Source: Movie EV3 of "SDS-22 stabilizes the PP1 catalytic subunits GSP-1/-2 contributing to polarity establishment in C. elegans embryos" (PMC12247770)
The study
The authors ask how the PP1 catalytic subunits GSP-1 and GSP-2 are regulated when the one-cell C. elegans embryo polarizes along its anterior-posterior axis. They deplete or mutate SDS-22, a conserved PP1 interactor, and follow the polarity protein PAR-2, which in normal embryos is enriched in the posterior. The kinase PKC-3 phosphorylates PAR-2; PP1 counteracts this.

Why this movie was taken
It compares two live embryos carrying the temperature-sensitive allele pkc-3(ne4246), from worms grown at the semi-permissive temperature of 22°C. Left (A): pkc-3(ne4246); gfp::par-2. Right (B): the same with sds-22(E153A), a substitution at a conserved residue reported to bind PP1 in human SDS22. Green is GFP::PAR-2. Midplane fluorescence images, 60x objective, one every 10 s, beginning at an early stage of the embryo. Anterior is left, posterior right. No clock or scale bar is visible in the frames supplied; many file frames are repeats. It is not stated whether display brightness is matched between panels or over time.

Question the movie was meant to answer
Where is GFP::PAR-2 over time in each embryo, and does its distribution differ between the two genotypes?

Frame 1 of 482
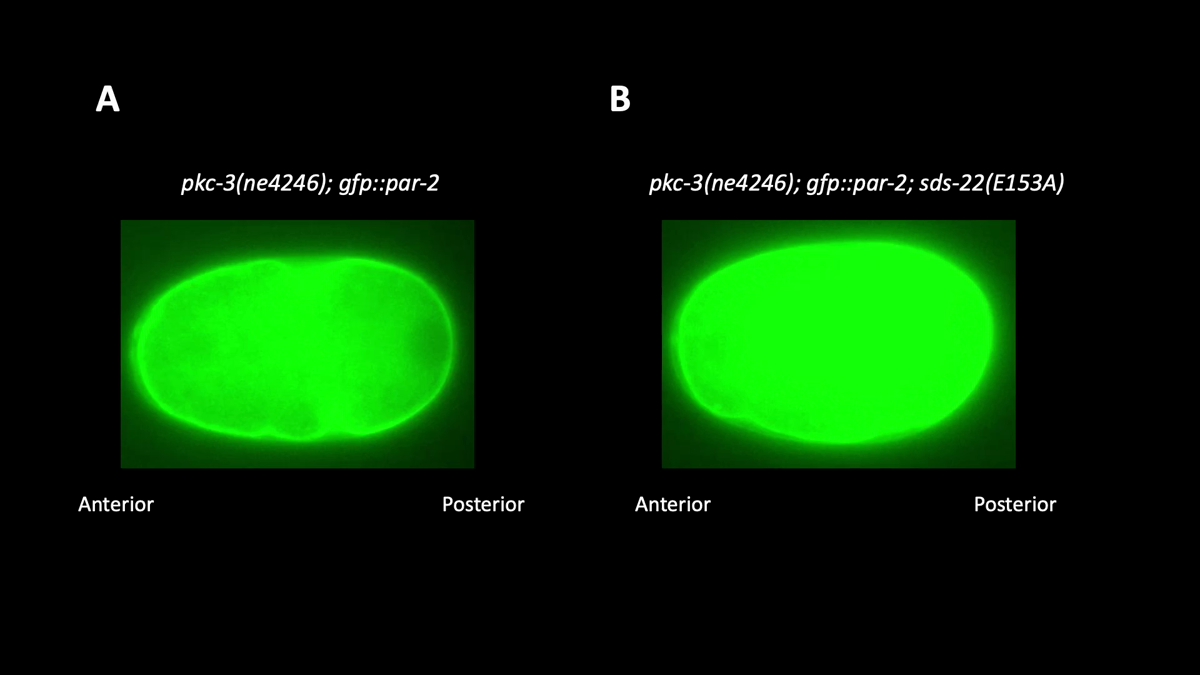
Each of these one-cell embryos is setting up its anterior-posterior axis, with GFP::PAR-2 reporting where the posterior polarity protein sits. In normal zygotes, PKC-3 phosphorylates PAR-2 and keeps it off the anterior membrane, while sperm-centrosome cues and cortical flow let PAR-2 load posteriorly. PP1 reverses the phosphorylation, favouring membrane binding. Here the temperature-sensitive PKC-3 is presumably only partly active, so PAR-2 should spread too widely; the experiment asks whether altering SDS-22 at a residue implicated in PP1 binding shifts that balance back.

In the pkc-3 single mutant, PAR-2 already lines the cortex around nearly the whole embryo, the anterior pole included, as expected if weakened PKC-3 cannot clear it. Shallow indentations near mid-length suggest a contractile cortex, probably around pseudocleavage, and the dim area at the posterior pole may be the sperm pronucleus excluding GFP.

The sds-22(E153A) embryo holds abundant PAR-2 signal throughout its cytoplasm, but the display is saturated over most of the cell, so a posterior cortical domain could be hidden. A rim is discernible at the anterior, where the cortex also dips slightly. Its PAR-2 distribution, and whether the two embryos are at the same stage, cannot yet be judged.

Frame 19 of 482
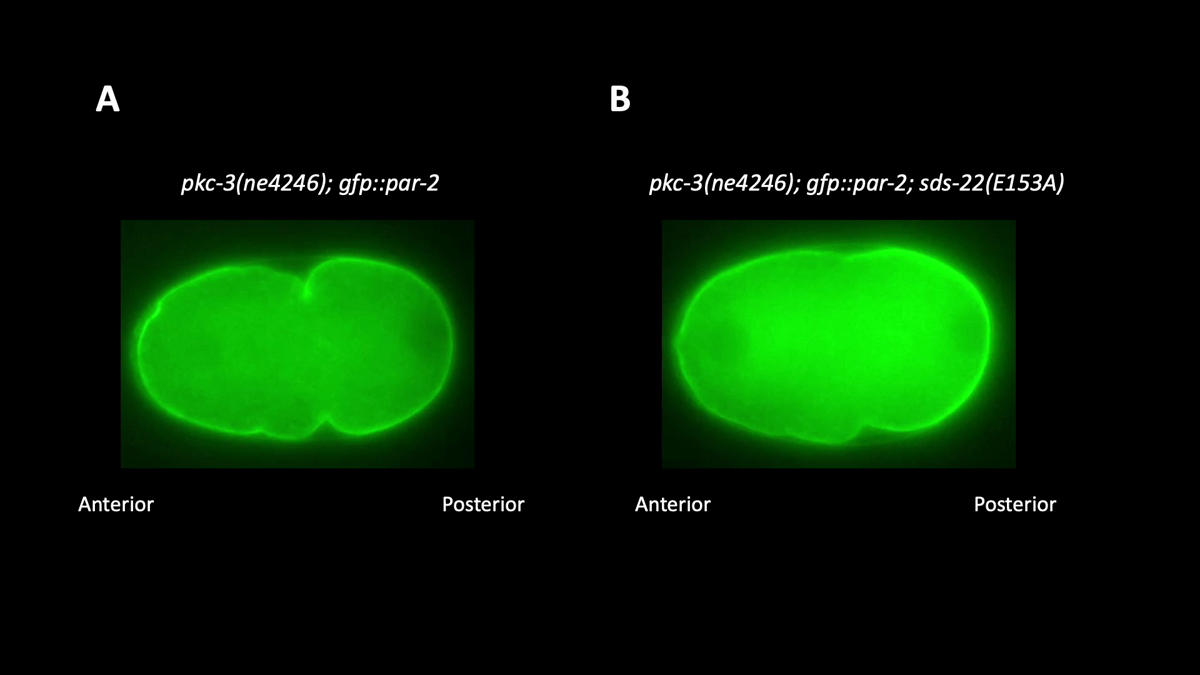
Both embryos are now in what looks like pseudocleavage, when the actomyosin cortex contracts anteriorly and ingresses transiently without dividing the cell. In the pkc-3 single mutant, shallow dips become a distinct furrow, deeper on one flank, and a small fold forms near the anterior pole. The sds-22(E153A) embryo furrows more weakly. It also shows dim areas near both poles, probably the oocyte pronucleus anteriorly and the sperm pronucleus posteriorly, so the two embryos appear to be at roughly similar stages.

PAR-2 still lines both halves of the single mutant's cortex, so contraction has not confined it to the posterior. Its brightness at the furrow tip may simply reflect folded membrane. In the double mutant, reduced saturation reveals PAR-2 on the posterior cortex, apparently stronger than the rim that persists anteriorly. This could be partial polarity, but bright cytoplasm still obscures the comparison. The overall dimming in both may be bleaching or display scaling, so it need not mean PAR-2 loss.

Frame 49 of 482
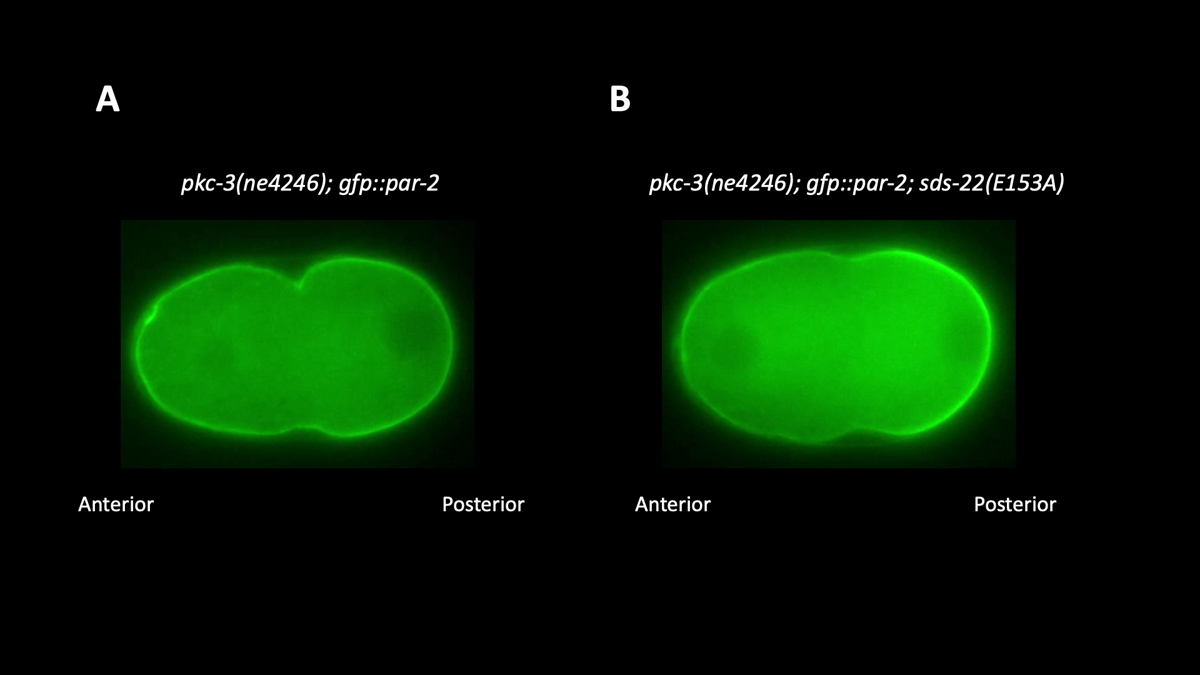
Pseudocleavage is changing shape rather than simply relaxing. In the single mutant, the deep flank of the furrow keeps its depth, about an eighth of the embryo's width, but opens into a wider notch, while the opposite flank loses half its depth; both sides begin to edge anteriorly. The sds-22(E153A) embryo's weaker furrow softens only a little. Pronuclei, which exclude GFP::PAR-2, stand out more clearly and sit slightly farther inside the poles, consistent with growth and the start of migration, though they remain far apart.

Meanwhile the genotypes differ more visibly. The single mutant keeps PAR-2 along the whole cortex, if anything a little brighter at the anterior pole. In the double mutant, PAR-2 is brightest on the cortex behind the furrow and weaker, but still present, ahead of it. This strengthens the earlier reading of partial polarity. If E153A reduces PP1 activity toward PAR-2, the residual PKC-3 could keep more PAR-2 phosphorylated and off the anterior membrane; the movie does not test that directly. The double mutant's cytoplasm dims steadily, which bleaching could explain as well as cortical loading.

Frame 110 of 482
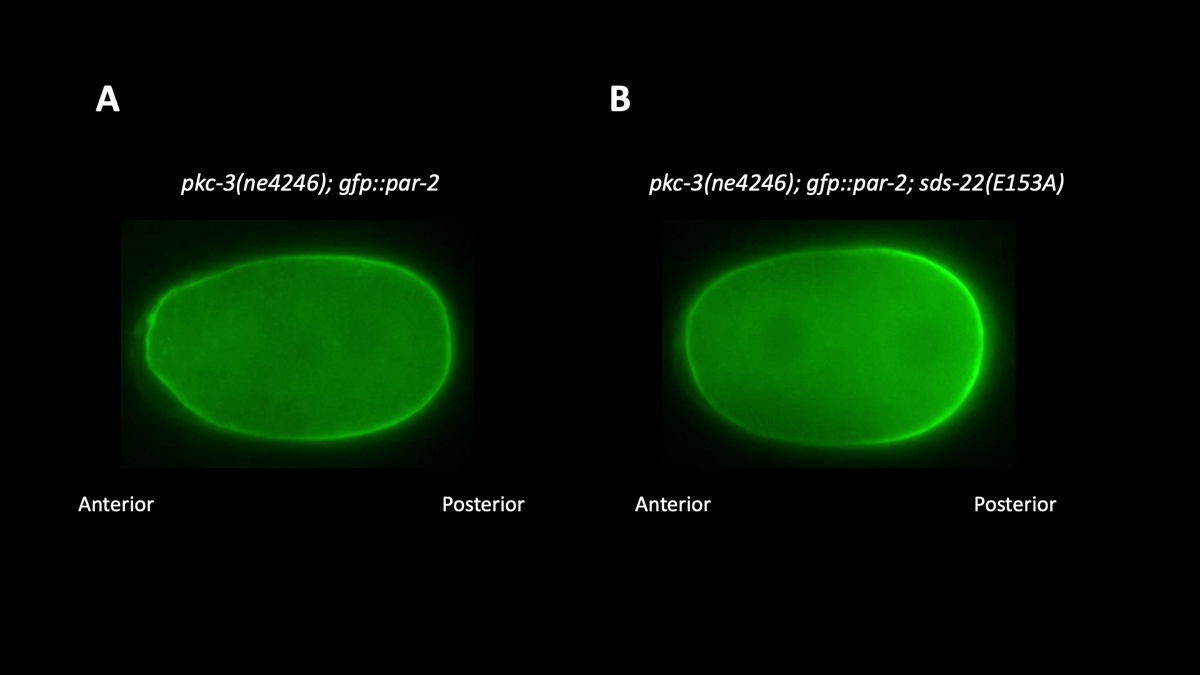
The anterior cortex keeps contracting before it smooths. In the single mutant the pseudocleavage furrow travels anteriorly, from just past mid-length to roughly 40-45% of the embryo's length in about a minute and a half, then disappears, leaving a tapered anterior end with small, changing folds at the pole. The sds-22(E153A) embryo's shallower furrow also moves anteriorly as it fades. Contractility is therefore still asymmetric in both, probably from actomyosin concentrated anteriorly. In the single mutant PAR-2 nevertheless lines the whole cortex, with its two poles now about equally bright, so the defect looks more like failure to exclude PAR-2 than failure to break symmetry.

In the double mutant, PAR-2 stays strongest on the posterior cortex, fading near mid-length to a weak anterior rim about half as bright. Because this asymmetry outlasts the furrow, membrane folding does not explain it; residual PKC-3 activity probably maintains it.

Both pairs of pronuclei move inward, in other embryos a microtubule- and dynein-driven process. The single mutant's nearly meet just behind mid-cell, while the double mutant's remain well separated, so the embryos may now differ in timing.

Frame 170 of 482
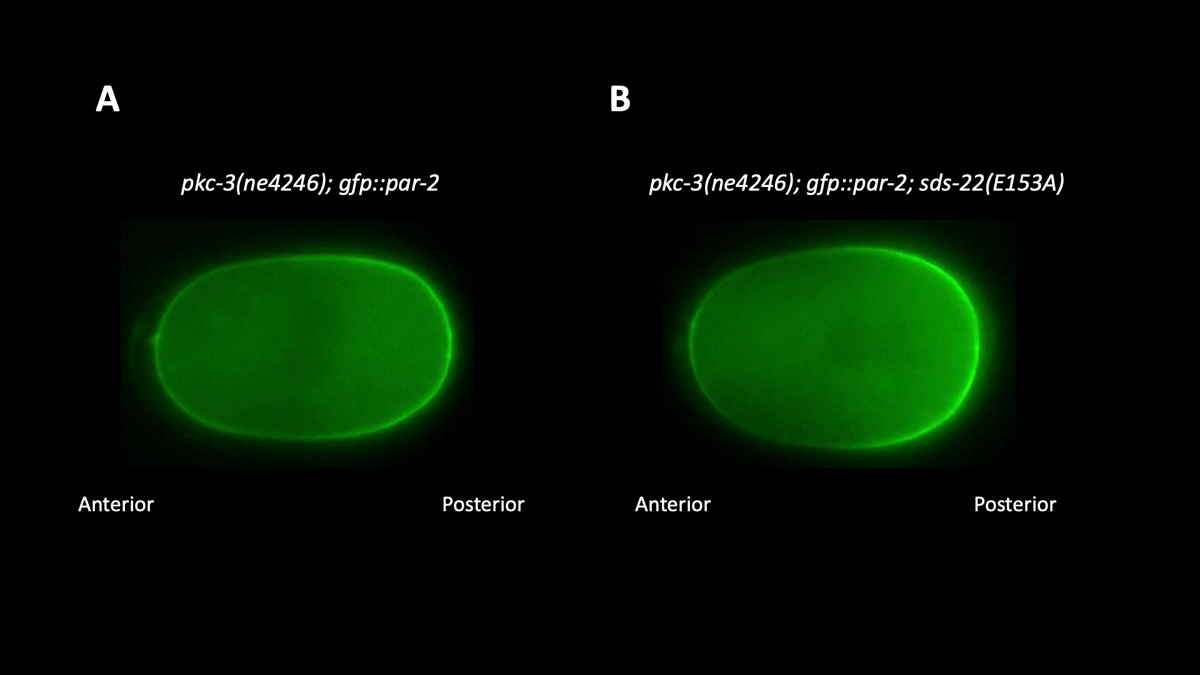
Both zygotes now bring their pronuclei together and carry them back toward mid-cell, in other embryos the work of centrosomal microtubules and cortical and cytoplasmic dynein. In the single mutant, the pair first lies along the long axis, then turns to a crosswise band near the centre, consistent with the rotation that lines centrosomes up along the axis, though they are not labelled. In the sds-22(E153A) embryo, the oocyte pronucleus runs rapidly past mid-cell to the posterior half, where the pronuclei appear to meet about a minute later than in the single mutant, and the dim zone then shifts anteriorly. Migration is modestly delayed, not blocked.

As the pronuclei meet, the single mutant's PAR-2 becomes asymmetric for the first time. Its anterior rim falls from as bright as the posterior to about 60% of it, while the posterior rim gains signal even though the cytoplasm is dimming. Bleaching cannot do that; residual PKC-3 may be clearing the anterior slowly, or cortical flow may carry PAR-2 back, and a change of focus could contribute. PAR-2 still lines the whole cortex, so exclusion remains incomplete. The double mutant is always further along: its strong posterior domain persists, and its weak anterior rim stands out briefly while that end flattens, perhaps through cortical compaction, then keeps fading.

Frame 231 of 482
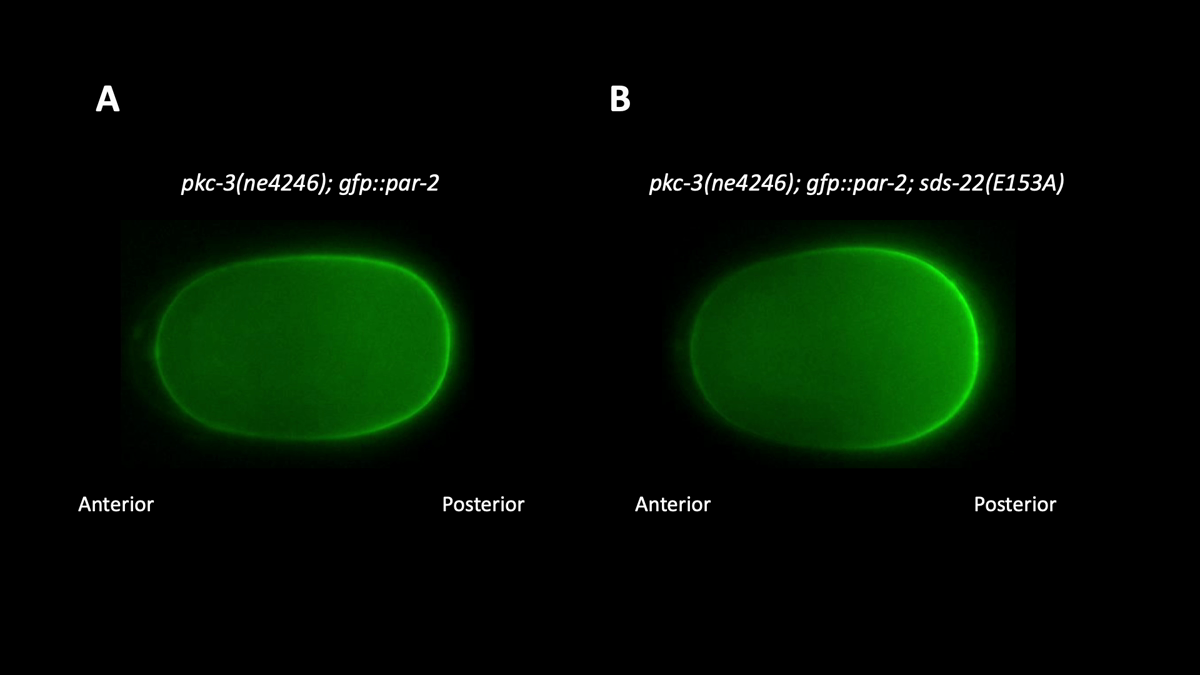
Both zygotes now appear to be entering mitosis. The pronuclei had excluded GFP::PAR-2, but the single mutant's dim central zone fades first. In the sds-22(E153A) embryo, the dim zone finishes centering, persists as a rounder patch, then blurs into the cytoplasm about a minute later. Nuclear envelopes probably became permeable to cytoplasmic PAR-2, though drift out of focus could contribute; spindles and chromosomes are unlabelled. The order preserves the double mutant's modest delay.

Polarity sharpens through this transition. The double mutant keeps a strong posterior PAR-2 cap while its anterior rim thins until barely traceable, at about a third of the posterior brightness. Because the posterior stays bright, bleaching alone does not readily explain this; residual PKC-3 may be clearing the anterior more effectively, or cortical compaction may have relaxed. The single mutant still carries PAR-2 around its whole cortex, but no longer evenly: its anterior pole has faded further, to a little over half the posterior brightness. Cell-cycle progression has thus brought partial asymmetry without full exclusion, as expected if some PKC-3 activity remains. Neither embryo shows a cleavage furrow yet.

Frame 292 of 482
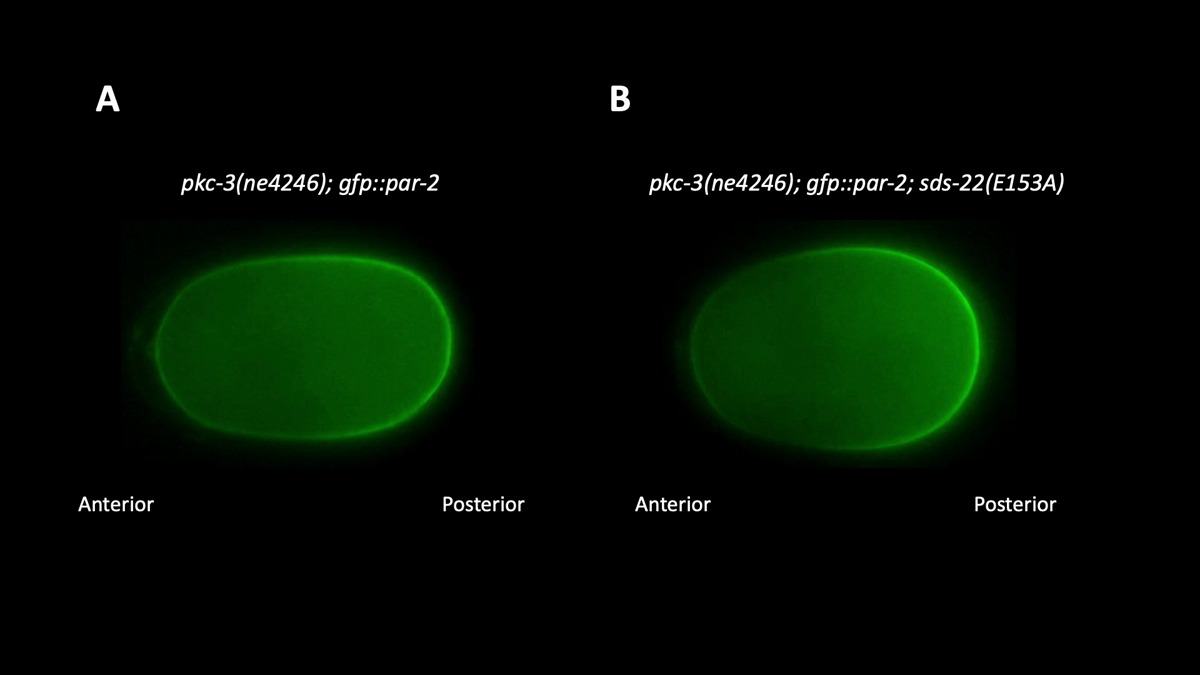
Both zygotes hold their PAR-2 patterns through what is probably mitosis, with no cleavage furrow yet. In the sds-22(E153A) embryo, the posterior PAR-2 cap keeps roughly the same extent, fading near mid-length to a barely traceable anterior rim; one edge stays put while the other creeps slightly forward. So stable a boundary suggests that PAR-2 loading and removal are near balance, probably because residual PKC-3 still opposes PAR-2 anteriorly. The cap and the cytoplasm each dim by just under a fifth, so bleaching is a simpler explanation than PAR-2 leaving the membrane. The brighter posterior cytoplasm may partly be out-of-focus light from the cap, so it is weak evidence for a cytoplasmic gradient.

The single mutant still carries PAR-2 around its whole cortex, anterior pole included. The posterior bias it gained earlier, nearly twofold between the poles, now holds steady instead of growing, so it too seems to have reached a balance, but one that leaves more PAR-2 on the anterior membrane. Its cortex and cytoplasm also dim in step. Neither embryo shows a nuclear shadow, consistent with the proposed mitotic stage, although the spindle is unlabelled.

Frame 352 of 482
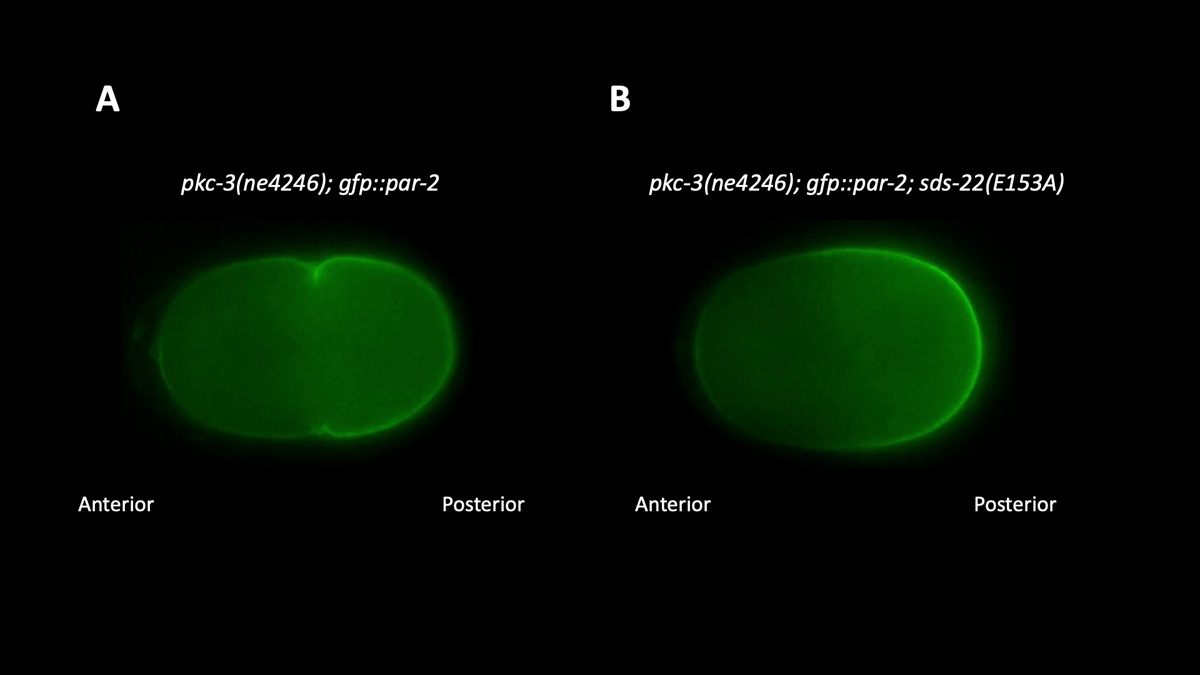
The single mutant has begun cytokinesis. Its posterior end flattens briefly, then the mid-cell cortex indents on both flanks, with one side cutting in much faster. This supports the earlier mitosis reading: in other zygotes the anaphase spindle directs actomyosin into a contractile ring, which often closes unevenly. The furrow lies just behind the midpoint, at 53-57% of the length, so the daughters may be only mildly unequal. PAR-2 still lines both sides of it, but the posterior pole has lost about a third of its signal while the cytoplasm holds steady, so bleaching is not the cause. The cortex beside the furrow keeps its PAR-2, so PAR-2 may be leaving the polar membrane or flowing toward the ring; focus could add to it. The anterior rim fades too, but less, so the posterior bias narrows slightly. The furrow tip is bright, probably because two membranes are folded together.

The sds-22(E153A) embryo has not furrowed, keeping its modest delay. Its posterior cortex briefly flattens and becomes slightly angular, then rounds again; spindle pulling or rocking might cause this, but the spindle is unlabelled. The PAR-2 cap persists through these deformations, dimming only in step with the cytoplasm while one edge creeps forward, and the anterior rim stays barely traceable.

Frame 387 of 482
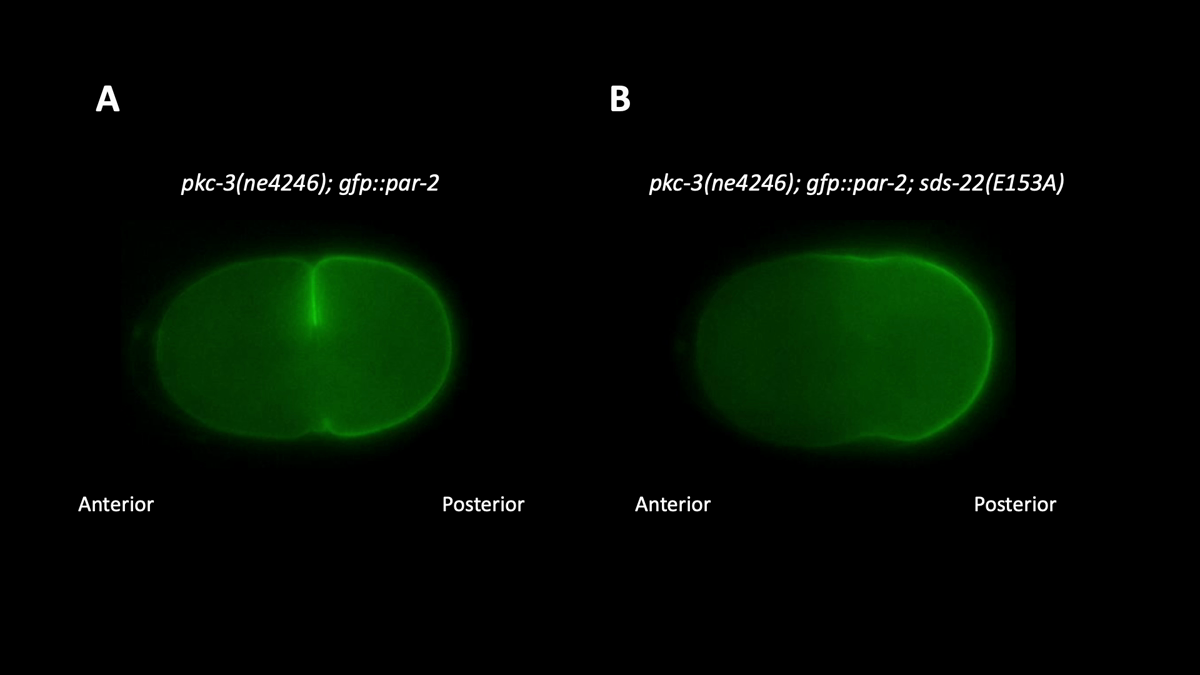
Cytokinesis is now under way in both zygotes. In the single mutant, the contractile ring closes almost entirely from one flank, driving a straight furrow about halfway across while the other flank stays a shallow notch. The furrow carries PAR-2 on its apposed membranes, and PAR-2 still lines the cortex of both future daughters, more weakly anteriorly, so both will probably inherit it.

The sds-22(E153A) embryo first lengthens slightly toward the posterior and narrows, its flanks flattening, then indents on both sides, nearly two minutes after the single mutant did. This probably reflects anaphase spindle elongation followed by ring assembly. Its first dips lie at about 59% of the length from the anterior, against 53-57% in the single mutant; so small a gap between two shallow, early furrows says little about spindle position. The PAR-2 cap meets the furrow on one flank and reaches clearly ahead of it on the other, so the future AB may receive a patch of PAR-2 there, though most should go to the posterior daughter. As the cell reshapes, the cap at the posterior pole dims more than the cytoplasm, just as the single mutant's did when it began to furrow. A change timed to division in both genotypes points to the cell cycle, or to flow toward the ring, and not to SDS-22.

